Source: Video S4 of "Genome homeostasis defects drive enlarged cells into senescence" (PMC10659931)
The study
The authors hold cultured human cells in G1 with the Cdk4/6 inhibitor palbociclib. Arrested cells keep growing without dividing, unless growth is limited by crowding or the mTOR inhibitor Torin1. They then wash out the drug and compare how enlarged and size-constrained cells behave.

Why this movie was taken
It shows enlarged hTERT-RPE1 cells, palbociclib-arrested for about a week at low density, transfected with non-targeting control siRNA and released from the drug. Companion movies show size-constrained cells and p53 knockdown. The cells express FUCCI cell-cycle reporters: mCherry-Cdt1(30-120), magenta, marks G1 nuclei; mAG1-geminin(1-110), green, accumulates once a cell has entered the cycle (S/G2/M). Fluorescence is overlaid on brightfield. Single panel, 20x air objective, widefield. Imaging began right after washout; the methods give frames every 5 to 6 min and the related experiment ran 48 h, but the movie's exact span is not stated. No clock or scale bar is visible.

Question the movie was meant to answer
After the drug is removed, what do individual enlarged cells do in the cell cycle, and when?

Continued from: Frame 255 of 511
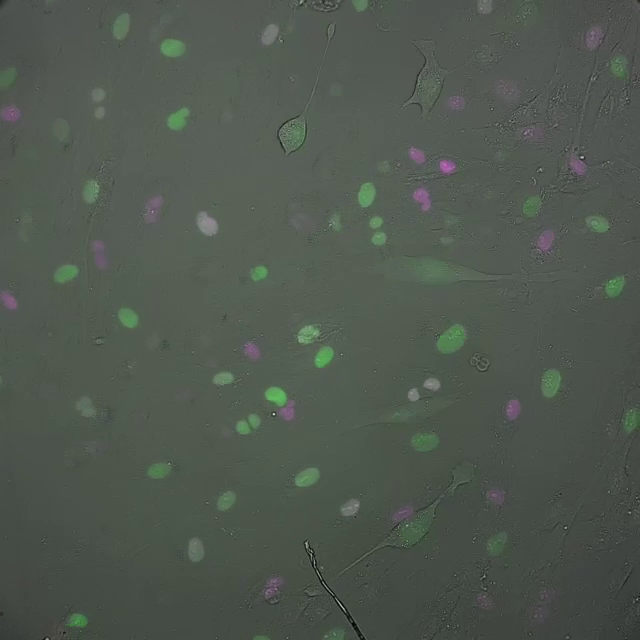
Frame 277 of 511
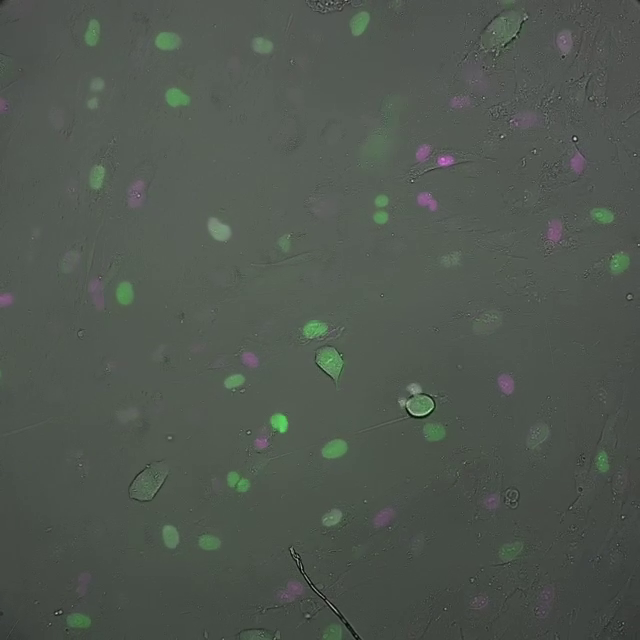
The fading nuclei now complete their exit without mitosis, at roughly 21 to 28 h. The largest nucleus, already half-dimmed, falls close to background while staying intact, with no contraction or rounding; the large nucleus to its lower right, one right of centre and one at the left do the same in near step. The largest takes about 3 h from first decline to near-loss, whereas a mitotic nucleus disperses its reporter within one or two frames. This fits APC/C-Cdh1 reactivating in G2. In other work, RPE1 cells released from 7 days of palbociclib often reverted from S/G2 to a G1-like state, and p53 loss abolished this [PMC8922273]; p53 is not measured here.

Other cells still divide. An upper-right polygon splits into two lobes, and a small cell left of centre goes from geminin dispersal to cleavage in about 35 to 40 min. The top cell with the long process instead rounds for about 30 min, then flattens within two frames into one granular patch with no furrow, so division probably failed. The cell beside the pale pair narrows, reels in a long process and becomes a geminin-positive sphere within about 2 h, leaving a thin fibre. New entrants include cells near the centre and lower left.

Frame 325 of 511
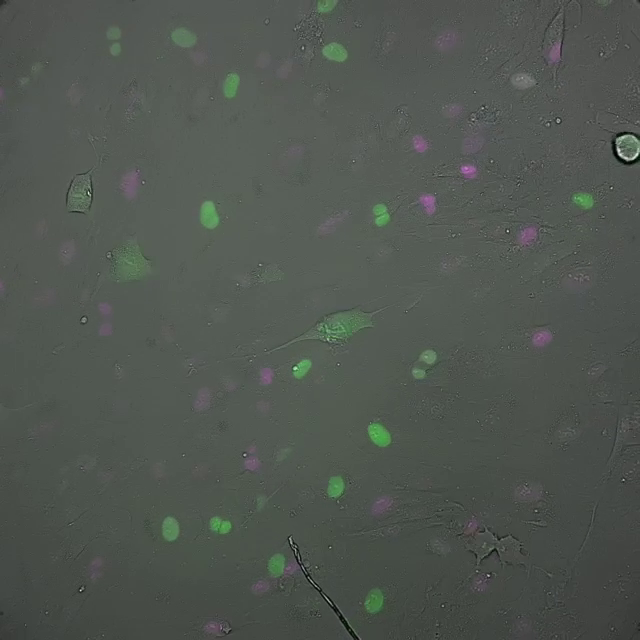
The pool of geminin-positive cells is draining, mostly through mitosis, at roughly 23 to 32 h. The bright cell beside a Cdt1-positive nucleus near the centre shows a complete division: it disperses geminin, becomes a broad spindle and cleaves without rounding. Its daughters separate with two small, faintly geminin-positive nuclei, so envelopes have re-formed and some reporter escaped APC/C. A lower-right cell splits into two ruffled lobes, and others near the right edge and upper left also form two lobes.

Several cells instead leave mitosis with no furrow in any frame. The sphere beside the pale pair respreads; the cell just below it disperses geminin, contracts to a lemon shape and flattens; a left-hand polygon and a rounded upper-left cell do likewise. A tailed cell near the top respreads and a single faint nucleus returns, which points to slippage or failed cytokinesis. Two left-hand cells and the granular central cell have lost nuclear confinement by the end.

The large lower-right nucleus that faded intact now seems to carry faint Cdt1, as expected if it skipped mitosis and returned to a G1-like state with replicated DNA, although DNA content is unmeasured.

Late entrants continue: a pale nucleus left of centre becomes strongly geminin-positive. The suspected binucleate pairs remain in step, and some cells stay Cdt1-only.

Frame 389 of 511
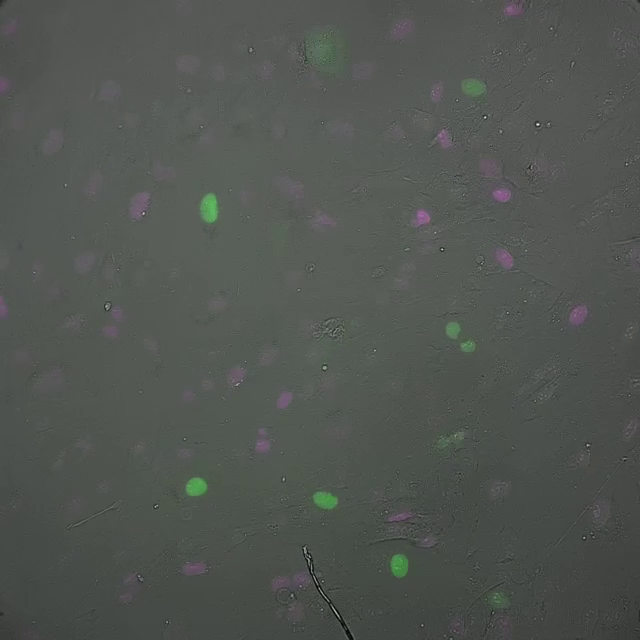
The first wave is winding down at roughly 27 to 39 h: geminin-positive nuclei fall from about 20 to 9, and more nuclei carry faint Cdt1. These are probably daughters and mitosis-skipping cells back in a G1-like state, with SCF-Skp2 off, but lineages are not traceable here.

Suspected binucleate cells prove able to enter mitosis and cleave. The lower-left pair disperses geminin into one contracted body, which splits into two lobes within a frame and flattens; the pair right of centre does the same, forming two dark-edged lobes. A right-edge cell, a small cell near the centre and one below the centre also split. A bright nucleus below the centre becomes compact, disperses geminin, then gives two unequal-looking lobes: one flattens at once, the other stays compact and bright for several frames, so this division may be abnormal.

Two nuclei near the top dim over about 1 to 2 h while intact, with no dispersal or contraction, probably more early APC/C-Cdh1 reactivation in G2.

Stragglers remain: the pale pair gains geminin in step, a pale upper-right nucleus also moves toward geminin, and a top cell has just dispersed its reporter. Other Cdt1-only cells may never have left G1.

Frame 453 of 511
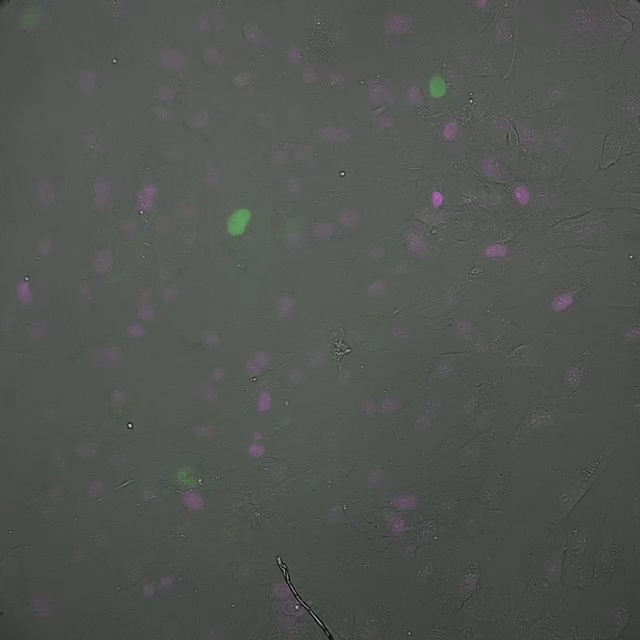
The first wave is nearly exhausted at roughly 32 to 45 h: only two nuclei remain strongly geminin-positive, while many nuclei carry Cdt1, mostly faint.

Late cells still leave by both routes. The top cell that had dispersed geminin contracts, cleaves into two lobes and gives two small nuclei holding residual geminin that fades over the next few hours. Two lower cells also lose nuclear confinement; one contracts into a broad polygon with long attachments, and both cleave into two lobes without rounding, then flatten and fade. By contrast, the small pair right of centre dims in step over about 2 to 3 h while both nuclei stay intact, and the lower-left bright nucleus then fades in place over a similar time to a mottled remnant. Neither visibly contracts, so APC/C-Cdh1 probably reactivated in G2, acting across a shared cytoplasm in the pair.

A dim geminin-positive nucleus appears at the upper left, origin uncertain, but there is no second wave. With the first divisions over 20 h old, many daughters and skippers are probably held in G1, perhaps by p21.

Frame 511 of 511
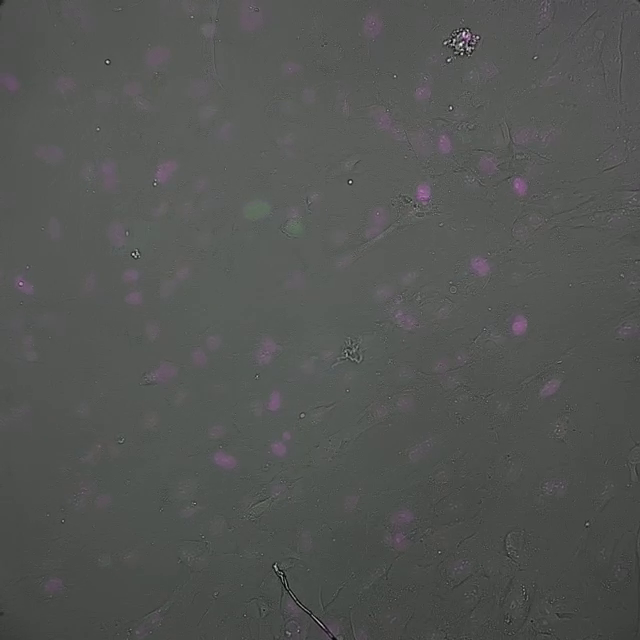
The first wave ends by both routes at roughly 38 to 51 h, leaving almost the whole population geminin-negative. The upper-right geminin-positive cell takes the mitotic route and divides: its reporter spreads into a dark-edged, rounding body that cleaves into two lobes about 45 to 55 min after dispersal, and the daughters flatten and fade within a few frames. The large nucleus left of centre instead fades steadily over about 5 h while intact and never rounds, so APC/C-Cdh1 probably reactivated in G2, more slowly than in earlier skippers.

There is still no second wave. A dim nucleus beside it gains a little geminin, then stalls, while many nuclei carry faint Cdt1, fitting daughters and skippers held in G1.

One Cdt1-positive cell near the top collapses between consecutive frames, within the last hour, into a blebbed, granular cluster still holding some reporter, probably apoptosis of a cell in a G1-like state.

So release is staggered: many enlarged cells divide, some leave mitosis without a visible furrow, some probably withdraw from G2, and others may never leave G1.

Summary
FUCCI reports the switch between APC/C-Cdh1, which destroys geminin in G1, and SCF-Skp2, which clears Cdt1 from S phase onward. Nearly all nuclei start Cdt1-positive, in widely spread cells. After washout, Cdk4/6 and then Cdk2 probably inactivate Rb and Cdh1, and geminin clearly rises over Cdt1 at about 5 to 6 h. By 10 to 12 h about a third of nuclei are mainly geminin-positive, while others lag for many hours.

The first mitosis begins at roughly 11 to 14 h, when geminin spreads through a contracting cell, and that cell cleaves at about 12 to 15 h. Entries cluster at roughly 15 to 25 h, and many cells divide, but several respread with no furrow. From about 18 to 22 h, some nuclei, later including the largest, lose geminin while still intact, probably leaving G2 without mitosis. By 42 to 51 h almost every nucleus is geminin-negative, many carry faint Cdt1, and no second wave has followed. Times assume 5 to 6 min per frame.

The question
The movie answers this partly. Enlarged cells re-enter the cycle out of step: geminin is visible by frame 65 and widespread by frame 153. Many then enter mitosis, with cleavage first seen at frame 148, a burst through frames 179 to 255, and late divisions up to frame 468. Others probably withdraw from G2: the first intact nucleus fades around frames 215 to 228, and the largest loses its geminin between about frames 237 and 272. Some appear to stay Cdt1-only, and frame 511 shows a mostly geminin-negative population.

Two companion movies whose nuclei start at about half this area, probably the size-constrained cells, drop to a few geminin-positive nuclei and then exceed 50 by frame 389, a second wave missing here. That points to size, but their identity is inferred from nuclear size. This movie does not give exact proportions, because cells migrate and daughters fade, and it cannot separate S from G2, prove permanent arrest or identify the cause. In other work, RPE1 cells released from 7 days of palbociclib showed the same delayed G1 exit and S/G2 reversion, and p53 loss abolished the reversion [PMC8922273].

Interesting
First, four well-separated intact nuclei, including the largest, passed half-loss of geminin within about five frames of each other (frames 250 to 254), while other geminin-positive nuclei held or gained signal. Fading took hours, against one or two frames for mitotic dispersal. After DNA damage in G2, RPE1 cells lose cyclin A similarly slowly, over 2 h, without envelope breakdown [PMC12316910]. Intact loss is clear; that the same switch acts here, and that the timing is more than coincidence, are guesses. A p21 reporter with DNA-damage imaging would test this.

Second, several rounded or contracted cells respread with no furrow in consecutive frames, including the left sphere (frames 173 to 176), the lower-left sphere (240 to 243) and the top sphere (262 to 265). The same sampling caught many cleavages elsewhere, and at the lower-left site one nucleus re-formed and became lobed. Slippage or failed cytokinesis is therefore likely for that cell, with moderate confidence for the others. H2B and membrane markers, then DNA-content measurement, would decide.

Third, close nuclear pairs present before release often change reporters together. Two late pairs dispersed geminin into a single body that then cleaved in two (frames 337 and 346), while another faded in step while intact. A shared cytoplasm may impose one Cdk decision. I am fairly confident for these pairs, though others separated. A membrane marker with lineage tracking would test it.

